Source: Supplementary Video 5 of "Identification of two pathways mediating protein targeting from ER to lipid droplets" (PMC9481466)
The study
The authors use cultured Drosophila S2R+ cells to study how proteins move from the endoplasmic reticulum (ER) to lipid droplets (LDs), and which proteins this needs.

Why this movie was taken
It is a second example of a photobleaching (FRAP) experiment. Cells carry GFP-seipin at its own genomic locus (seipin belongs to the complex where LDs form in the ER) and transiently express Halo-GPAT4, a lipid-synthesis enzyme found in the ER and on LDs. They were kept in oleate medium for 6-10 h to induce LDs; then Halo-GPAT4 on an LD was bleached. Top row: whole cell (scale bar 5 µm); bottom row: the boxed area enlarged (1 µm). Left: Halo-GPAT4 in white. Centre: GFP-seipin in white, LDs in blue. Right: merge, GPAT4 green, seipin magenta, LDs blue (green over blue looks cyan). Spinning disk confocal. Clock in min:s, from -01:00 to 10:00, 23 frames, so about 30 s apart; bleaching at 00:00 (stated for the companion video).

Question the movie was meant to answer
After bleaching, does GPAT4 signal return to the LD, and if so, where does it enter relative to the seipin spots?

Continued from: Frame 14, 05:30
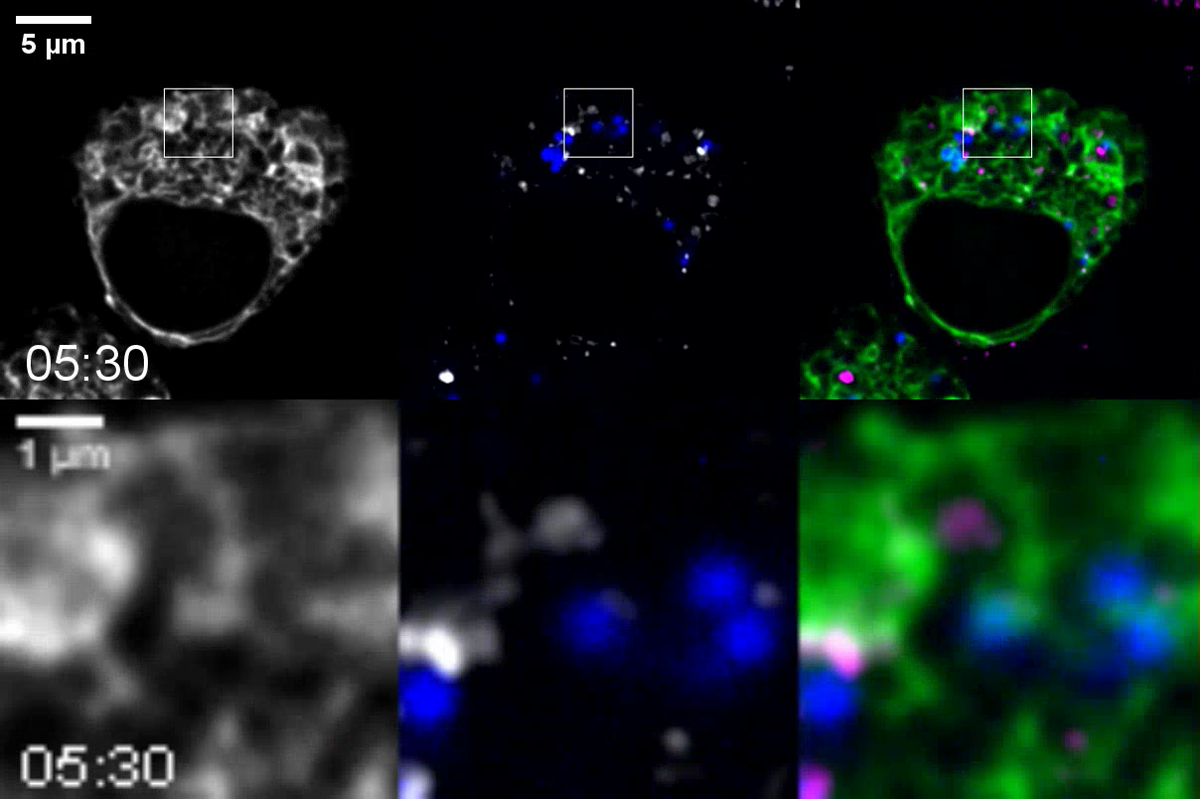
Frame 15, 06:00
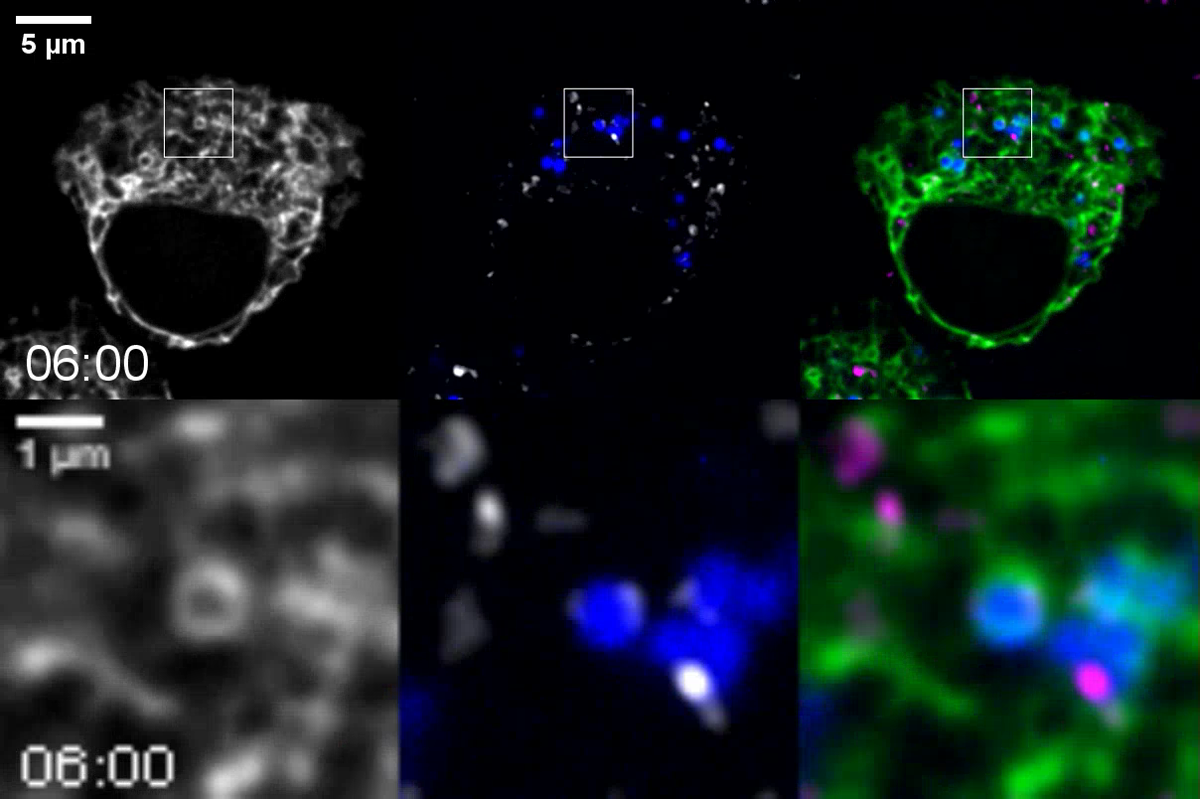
The bleached droplet now carries fluorescent GPAT4 around its whole edge, the strongest evidence so far that unbleached enzyme has reached its monolayer. GPAT4 forms a closed ring around the oil core, brighter than most of the surrounding ER and close to its brightest tubules, but well below its pre-bleach level, so recovery is real but partial.

The ring's sudden appearance need not mean a burst of delivery. ER tubules throughout the cell are sharper, its outline is broader and more droplets are visible, so the focal plane has probably changed and exposed a rim that was already filling. Closely wrapped ER remains possible, but the closed ring fits monolayer loading better.

Because GPAT4 spreads around the surface, this ring cannot show where it entered. It is somewhat thicker on the side where a faint seipin spot lies, the same side that held the patch at 04:00, which keeps a seipin-marked route possible without proving it. The brightest seipin focus touches a neighbouring droplet with little GPAT4, so seipin contact still does not predict loading.

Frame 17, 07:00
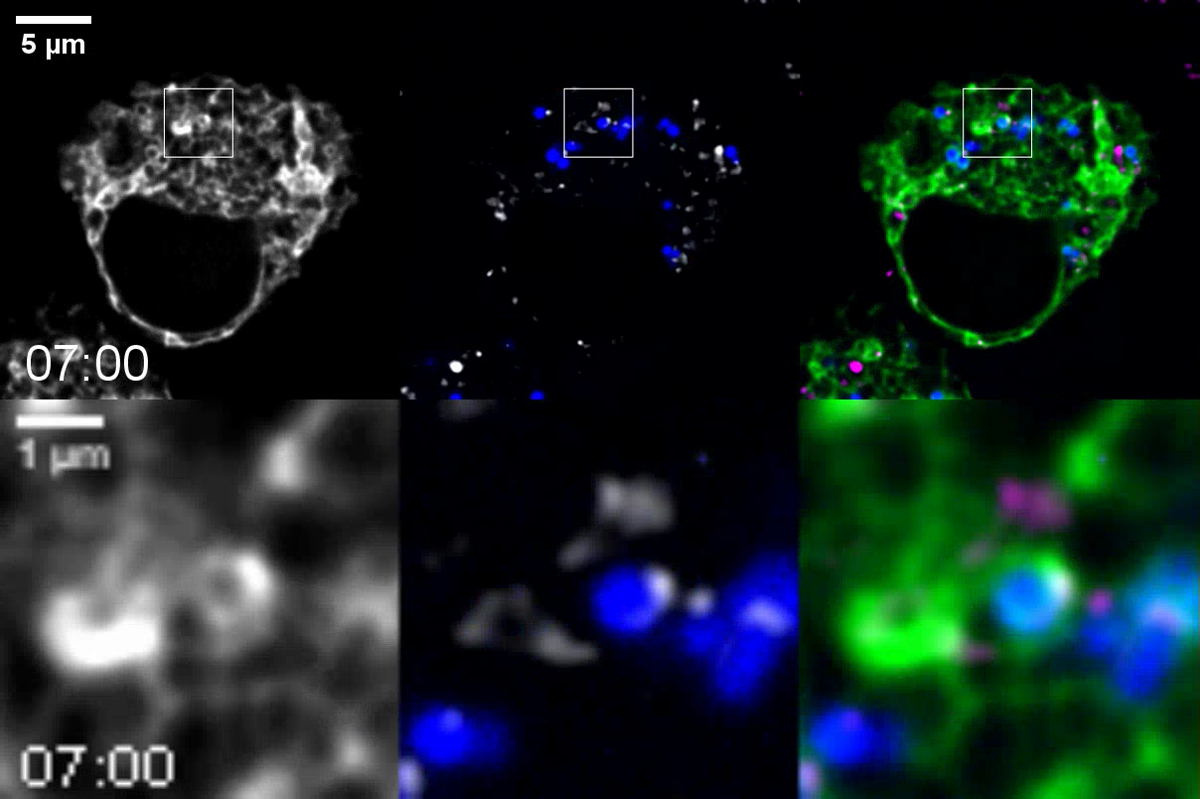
The bleached droplet keeps gaining GPAT4: its rim is about 40% brighter at 06:30-07:00 than at 06:00, while the cell as a whole brightened only about 5%. The rim persists as the surrounding ER rearranges, so a chance wrapping of ER is less likely and genuine, still partial, monolayer loading more so.

By 06:30 a compact seipin focus lies on the droplet's side facing the cluster, and it remains at 07:00; the GPAT4 rim is brightest just there in both frames. This fits a seipin-marked neck supplying GPAT4, but protein on a fluid monolayer should even out between frames, so the excess probably includes GPAT4 in ER docked at that contact. The rim was already closed at 06:00, when only faint seipin was visible on this side, so the bright focus cannot be assigned as the original entry site.

Nearby, GPAT4 has built up strongly around a seipin patch with no oil core, probably stacked or folded ER. Its brightness therefore reports local ER membrane, not droplet recovery.

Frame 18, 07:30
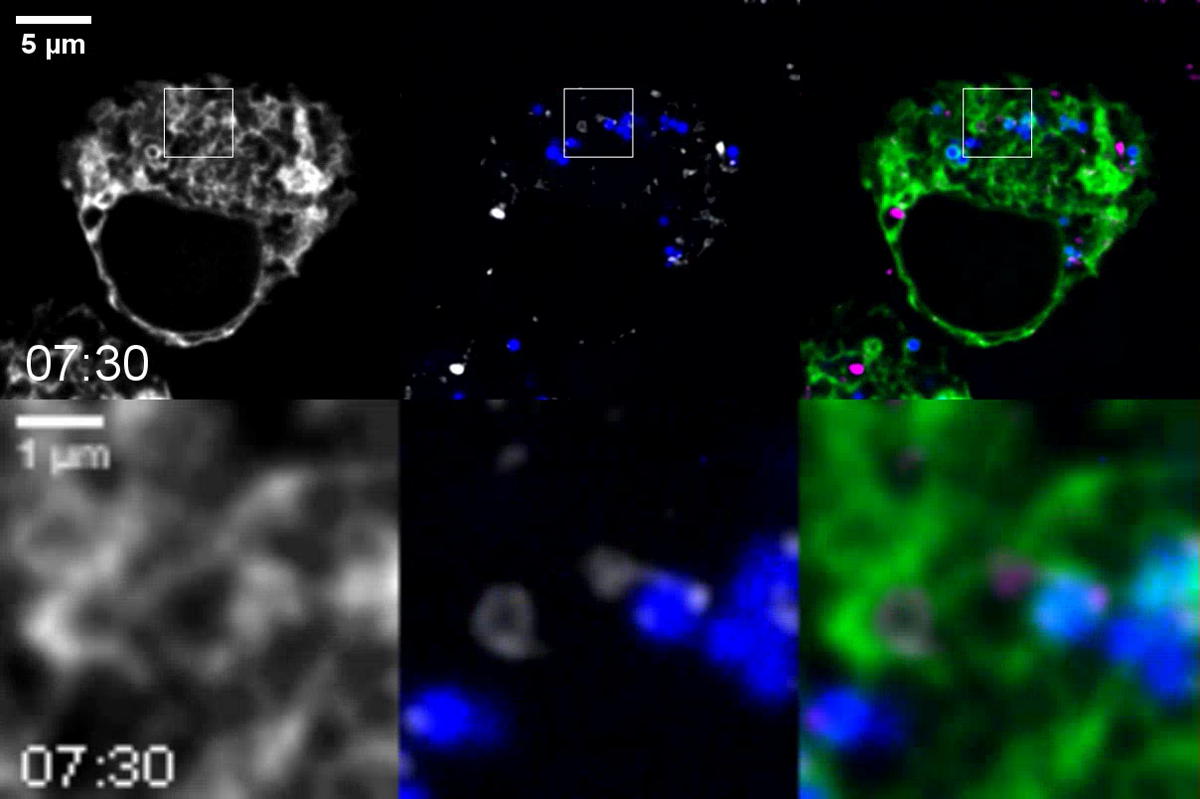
The bleached droplet still carries partial GPAT4, but the extra brightness beside its seipin focus has gone. GPAT4 now overlaps the oil core as an uneven patch, about as bright as nearby ER, and the clear ring of 07:00 is blurred. The droplet has probably turned or shifted slightly in focus, so this is neither further recovery nor clear loss.

Seipin persists on the side facing the cluster, though smaller and dimmer, while a diffuse patch now touches the opposite side. The GPAT4 excess faded while this focus remained, which fits ER passing over the contact rather than a steady stream of enzyme through it.

The nearby GPAT4-rich ER has largely dispersed or left the focal plane within 30 s, so it was no stable stack. Its seipin patch now forms a ring over half a micrometre wide with no oil core. That is far larger than a single seipin oligomer, so it is probably seipin-bearing membrane around another structure.

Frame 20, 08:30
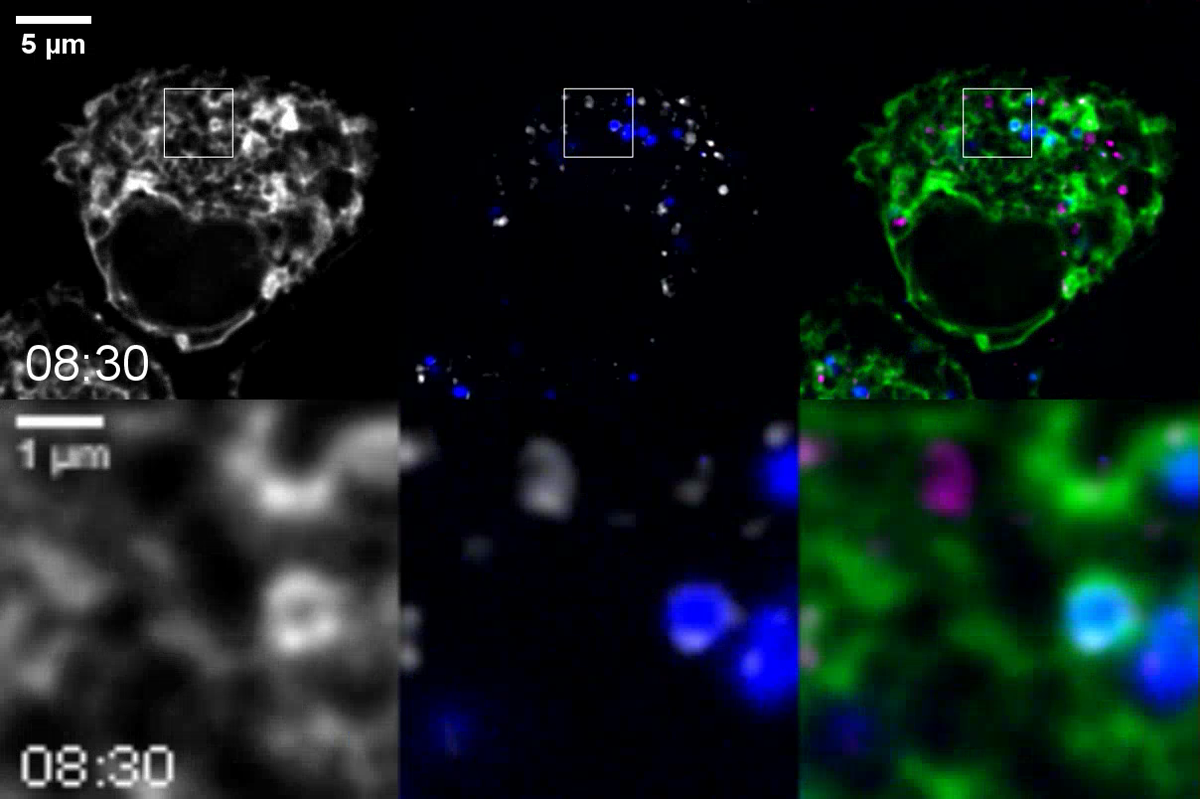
The bleached droplet again shows a closed GPAT4 ring at 08:30, and it outshines most nearby ER. Its mean signal is only slightly above that of 07:00, although the rim peak is higher and the surrounding ER has become dimmer. The nuclear indentation and broader cell outline show that the focal plane has changed, so part of the contrast may be sharper focus. Compared with 06:00 the gain is clear, about half as much again, which favours real accumulation that is slowing or has nearly levelled since 07:00.

At 08:00 GPAT4-rich ER reached the droplet on a side where no seipin was visible, and GPAT4 was brightest at that contact. By 08:30 a gap separates the droplet from curved ER there. This could have been a passing contact or a seipin-independent route; the images cannot distinguish them. The seipin focus facing the cluster had gone by 08:00, and only dim spots now mark the droplet's edge, while the touching neighbour remains GPAT4-poor.

The large seipin patches away from oil cores lie in GPAT4-poor gaps, so my reading of seipin-bearing ER is doubtful; degradative compartments or autofluorescence are possible.

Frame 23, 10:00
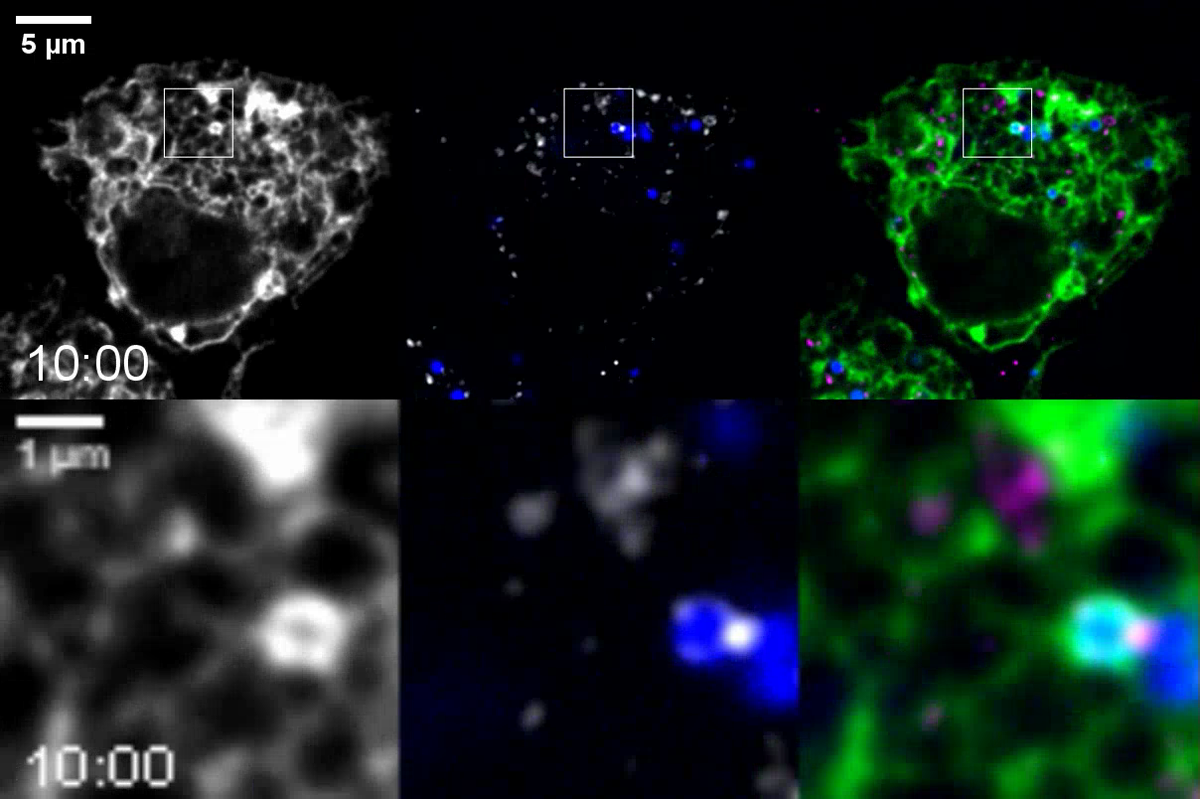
The bleached droplet has kept its GPAT4 and ends well above the level of most nearby ER. Its closed rim holds a steady brightness from 08:30 through 09:00 and 09:30, then is brightest and thickest at 10:00. That last step is a single frame in which ER throughout the cell is also sharper and brighter, so it may be exaggerated by focus. The persistent ring makes slow loading of the monolayer the best explanation, and it still falls short of the much larger saturated signal before the bleach.

Seipin returns between this droplet and its neighbour, faintly at 09:00 and as an intense focus by 10:00. It could belong to either droplet, and the neighbour remains GPAT4-poor. Because the rim was already filled, and is not brighter at this focus, it cannot mark the first entry site, though it could support later delivery.

The movie therefore shows GPAT4 recovery over minutes without fixing its route. GPAT4 was often strongest on the seipin-marked side between 03:30 and 07:00, but ER also touched the droplet without seipin at 04:30 and 08:00. The wider study describes a late route that uses membrane-fusion machinery and, by the authors' reading of the companion video, ER-droplet connections away from seipin; this slow recovery is compatible with that but does not demonstrate it.

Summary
This oleate-fed cell stores triacylglycerol in lipid droplets. GPAT4 makes glycerolipid precursors and, from other work, can move from the ER bilayer onto a droplet's monolayer across a membrane connection. Before bleaching (-01:00, -00:30), one droplet carried far more GPAT4 than the ER and its neighbours. Bleaching darkened its GPAT4 but left the oil core in place (00:00). By 01:30 the nearby ER had partly refilled, probably by diffusion, while the droplet stayed dark through 03:00, so delivery to its surface probably limits recovery. A GPAT4 patch then overlapped seipin at its edge (03:30-04:00). Signal over the droplet rose at 04:30 but fell back to the ER level by 05:00-05:30. A closed rim appeared at 06:00, was about 40% brighter by 06:30-07:00, blurred at 07:30, held steady from 08:30 to 09:30, and was brightest in the last frame. Seipin foci came and went meanwhile. Droplet movement and focus changes make the exact rate, and to a lesser degree the droplet's identity across frames, uncertain.

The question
Partly answered. GPAT4 does return: the droplet is dark at 01:30, ringed at 06:00-07:00, and its rim outshines most nearby ER at 08:30-10:00. The recovered fraction cannot be measured, because the pre-bleach signal was saturated and focus varied, but recovery is incomplete at 10 minutes. Recovery over minutes agrees with earlier Drosophila work, where GPAT4 loaded droplets with a time constant of 3.6 min after targeting was restored (PMC3913038).

The entry site is not resolved. In most frames from 03:30 to 07:00 with seipin in view, the GPAT4 excess lay on the seipin-marked side, but docked ER would look the same. Against a simple seipin route, seipin touched the dark droplet at 02:00 without visible loading, GPAT4-rich ER touched it without seipin at 04:30 and 08:00, and seipin-marked neighbours stayed GPAT4-poor. In the companion video the brightest part of the recovering rim stays well away from one stable seipin spot, and its authors conclude that entry is seipin-independent. A later review agrees but calls the separate-bridge model debated (PMC12687460). This movie, with one optical section every 30 s, neither shows nor excludes it.

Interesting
Adjacent droplets differ in GPAT4. The bleached droplet became loaded while a touching neighbour stayed GPAT4-poor (10:00). Perhaps only some droplets have a usable ER connection, or their surfaces differ. I am fairly confident of the difference, not its cause. Bleaching several droplets per cell, followed by electron tomography, would test this.

The droplet's recovery lagged behind the ER's by minutes. Access may open intermittently, or transfer may be continuously slow; focus changes limit my confidence to moderate. Fast volumetric FRAP, with and without depletion of the fusion machinery, could separate stepwise from steady filling.

The GFP channel gained a crescent on the bleached droplet at 00:00, and a fuller halo appears at bleaching in the companion video. Some of it may be blue-shifted product of the bleached Halo dye instead of seipin (a guess); bleaching a cell without GFP-seipin would test this.

Large GFP-channel patches without oil cores, one ring-shaped at 07:30 and others in GPAT4-poor gaps at 08:30-09:30, could be degradative compartments, unusual ER or autofluorescence. The patches are clear; their identity is a guess. Untagged cells, lysosome and ER markers, and correlative electron microscopy would distinguish these.

